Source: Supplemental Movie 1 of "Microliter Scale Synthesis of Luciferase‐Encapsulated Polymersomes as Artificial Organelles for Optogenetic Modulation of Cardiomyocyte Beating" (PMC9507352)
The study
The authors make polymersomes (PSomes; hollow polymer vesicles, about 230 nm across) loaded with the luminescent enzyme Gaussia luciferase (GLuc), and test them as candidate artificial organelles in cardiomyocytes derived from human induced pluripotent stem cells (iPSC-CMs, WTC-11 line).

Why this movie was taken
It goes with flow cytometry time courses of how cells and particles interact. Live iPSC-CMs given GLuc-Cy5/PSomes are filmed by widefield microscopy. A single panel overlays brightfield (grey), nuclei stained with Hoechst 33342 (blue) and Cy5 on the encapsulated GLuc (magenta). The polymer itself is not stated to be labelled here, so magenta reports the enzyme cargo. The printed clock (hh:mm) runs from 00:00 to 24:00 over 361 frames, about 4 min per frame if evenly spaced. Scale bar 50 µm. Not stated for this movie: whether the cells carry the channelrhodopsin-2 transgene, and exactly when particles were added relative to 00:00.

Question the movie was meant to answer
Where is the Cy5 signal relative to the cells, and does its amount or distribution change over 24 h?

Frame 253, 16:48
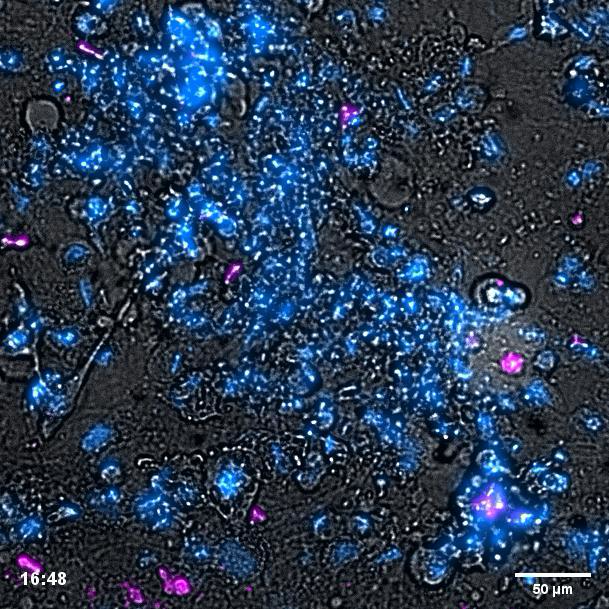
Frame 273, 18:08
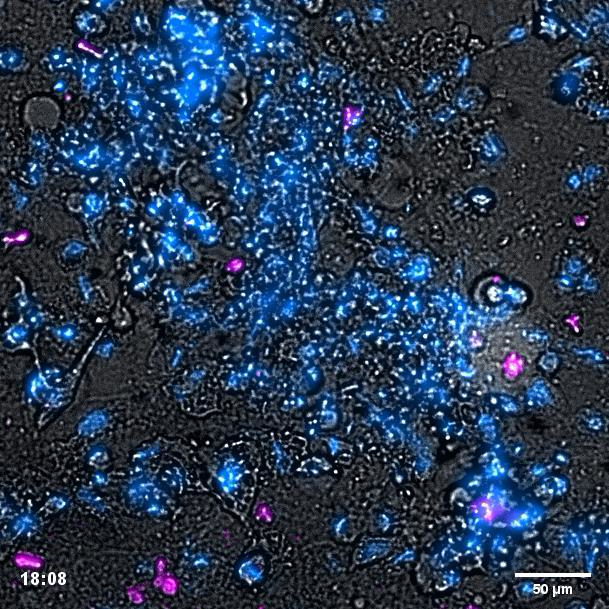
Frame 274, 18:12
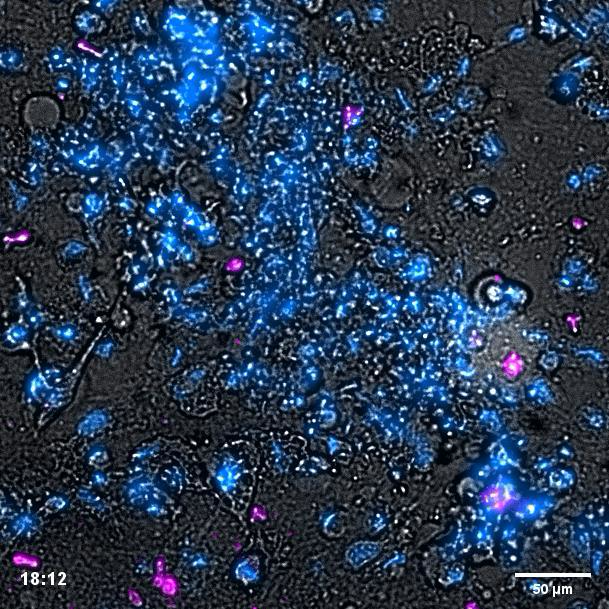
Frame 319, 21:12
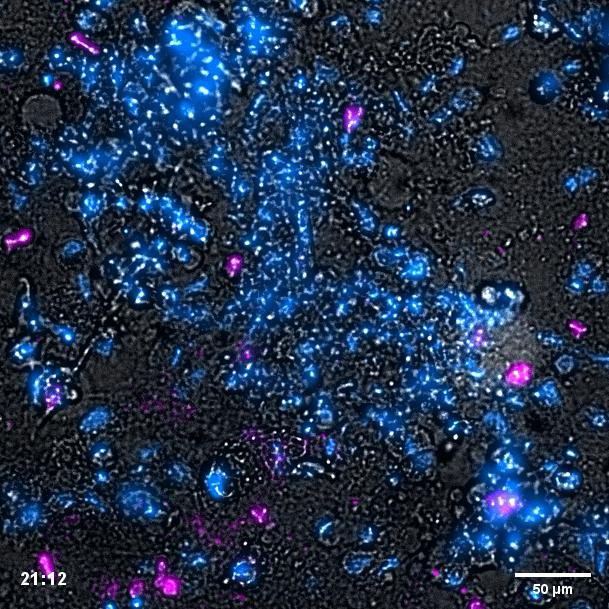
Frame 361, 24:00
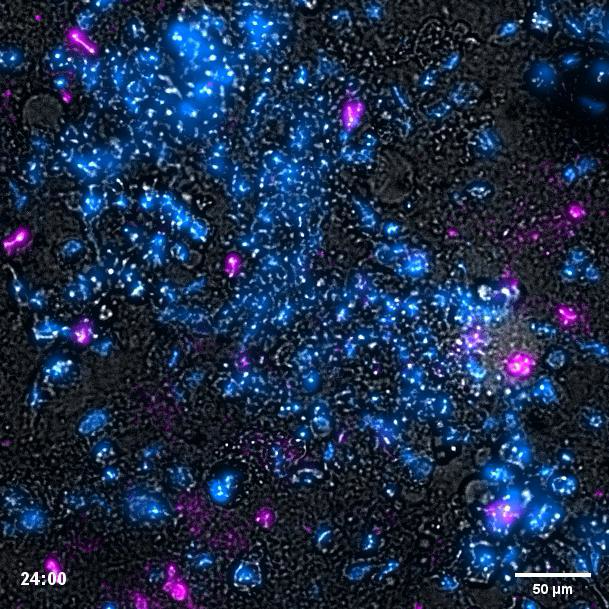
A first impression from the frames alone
Late grainy Cy5 clouds of cell-like extent with no nucleus inside. Seen: clouds of fine Cy5 grains are barely visible at 19:12, clear by 19:44–19:52, and change outline and place to 24:00 without dispersing. They gain more than the compact patches do and contain no clear nucleus. Inference: they could mark endosome-filled thin motile cells or anucleate fragments, cargo-bearing trails left on the substrate by retracting cells, or fine aggregates settling on bared substrate. The first options would mean delayed handling of cargo in a form distinct from the early clumps; deposited trails would be an export or loss route for an artificial organelle.

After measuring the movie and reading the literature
Late grainy enzyme haze among dying heart cells
From about 18 to 19.5 hours (later at far right), six faint clouds of labelled enzyme appear in one filmed field; in the three tested over time the outline holds for hours while the specks change between frames, but whether this cargo lies inside thin cells or loose on the ground cannot be told.

The decisive tests cannot be run: there is no raw Cy5, membrane label, focus stack or cell-free well. What follows concerns six clouds in one field.

The clouds are real. After separating Cy5 from Hoechst and brightfield, five rise to half-strength at frames 280-292 and one, at far right, from about frame 332. The three largest together climb from background to 14.6 display units by frames 301-315. Compact patches rise little when pooled, but 6 of 8 rise singly, up to 2-fold. With a display clipped at black, part of the apparent onset may therefore be a threshold or focus effect. The source paper's Fig. S12 shows the clouds at 21 and 24 h without comment.

Their behaviour is informative. In 3 of 3 tested, the coarse outline lasts at least two hours while fine texture is almost lost from one 4-min frame to the next (about 0.15, against about 0.9 in compact patches). Signal fluctuates more in clouds than in patches. This speaks against immobile trails and against whole cells crawling, for those clouds.

Where they lie is less clear. Five of 6 sit mostly on smooth ground, but random-shift tests reach significance in only 2 of 6, and nuclei are not significantly avoided in any. Smooth, nucleus-free ground becomes cloud twice as often as other ground, yet 83% of it stays dark. A cell visibly contracted out of the area beforehand in 1 of 6: cloud B, where a flat cell rounded up between frames 256 and 257. Cloud A is suggestive. Cloud C overlies a nucleated cell and a textured area, against the bare-ground reading.

I give loose mobile material over gaps about 38% and vesicles in thin cells about 33%. The paper's confocal images show fine puncta in cell-shaped fields, and flow cytometry finds nearly all cells positive at 24 h, which favours vesicles. Export by retracting cells remains an idea with one supporting event and contrary grain turnover.

The reader's observation stands with two corrections: the largest territories are mostly fixed, and one cloud contains a nucleus. Its interpretations cannot be separated here. The other two movies carry no Cy5. The nearest papers opened describe early uptake, vesicle motion and dye release, not such clouds. The practical point is modest: the late Cy5 rise in this movie should not by itself be counted as internalisation.

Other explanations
1. Cargo vesicles in thin living cells or lamellae (about 33%). For: lasting lobed outlines; C has a nucleus; confocal S17 shows fine puncta in cell-shaped fields at 2 and 24 h; vesicles can reshuffle in 4 min (established; microtubule transport in PMC6940201). Against: no nucleus within most of the other clouds and no brightfield edge seen at A or B; B's cell had visibly contracted.
2. Focus drift or black-level crossing revealing material already there (about 18% as main cause, probably contributes). For: display clipped to black; most compact patches rise too, up to 2- to 2.5-fold; total bright Cy5 falls then rises from about frame 230; bottom-to-top order; brightfield dims and sharpness drifts steadily; flow uptake is mostly early. Against: no sharpness step at onset; far right lags by about 50 frames; clouds gain far more than patches, though clipping can exaggerate this.
3. Deposits or migrasome-like trails from retracting cells (about 8%). For: B only. Against: fixed deposits should keep their grain pattern, and it is nearly lost in 4 min.
4. Anucleate fragments, contamination or other (about 3%): no specific evidence.

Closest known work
Nearest opened: PMC9507352 itself (passages, Fig. 3, S10-S19): the same clouds are pictured in S12 but not described or measured. PMC6940201 (opened at passages): polymersomes enter cells within 3 h and move along microtubules; same particle class and mobile grains, but intracellular, early, not a late cloud. PMC4941396 (opened at passages): gradual intracellular brightening from dye release within an hour; different timing and form. Abstract only: PMC9786993 (migrasomes on retraction fibres); PMC3843813 (agglomerates in surface-connected compartments that can look internal). Left as new: only the description of late onset with lasting outline and fast grain turnover, in one field.

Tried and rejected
Hoechst or grey masking of early clouds: rejected by unmixing. Earlier sub-threshold signal: A-C masks are near background until about frame 255, but clipping prevents proof of absence. Pixel noise: rejected for two clouds. Stage jump at 255-256: only the lower left moved (about 2.5 px), so local. Clouds always touching a compact patch: no, nearest distances 0-41 px. Retraction as a general cause: not supported, 1 of 6. Smooth-ground enrichment: only 2 of 6 significant. Nucleus-avoidance: not significant in 6 of 6. Grain tracking: not possible at 4 min per frame with compressed colour. My first draft's pooled 7% patch rise hid single-patch rises up to 2-fold and has been corrected.

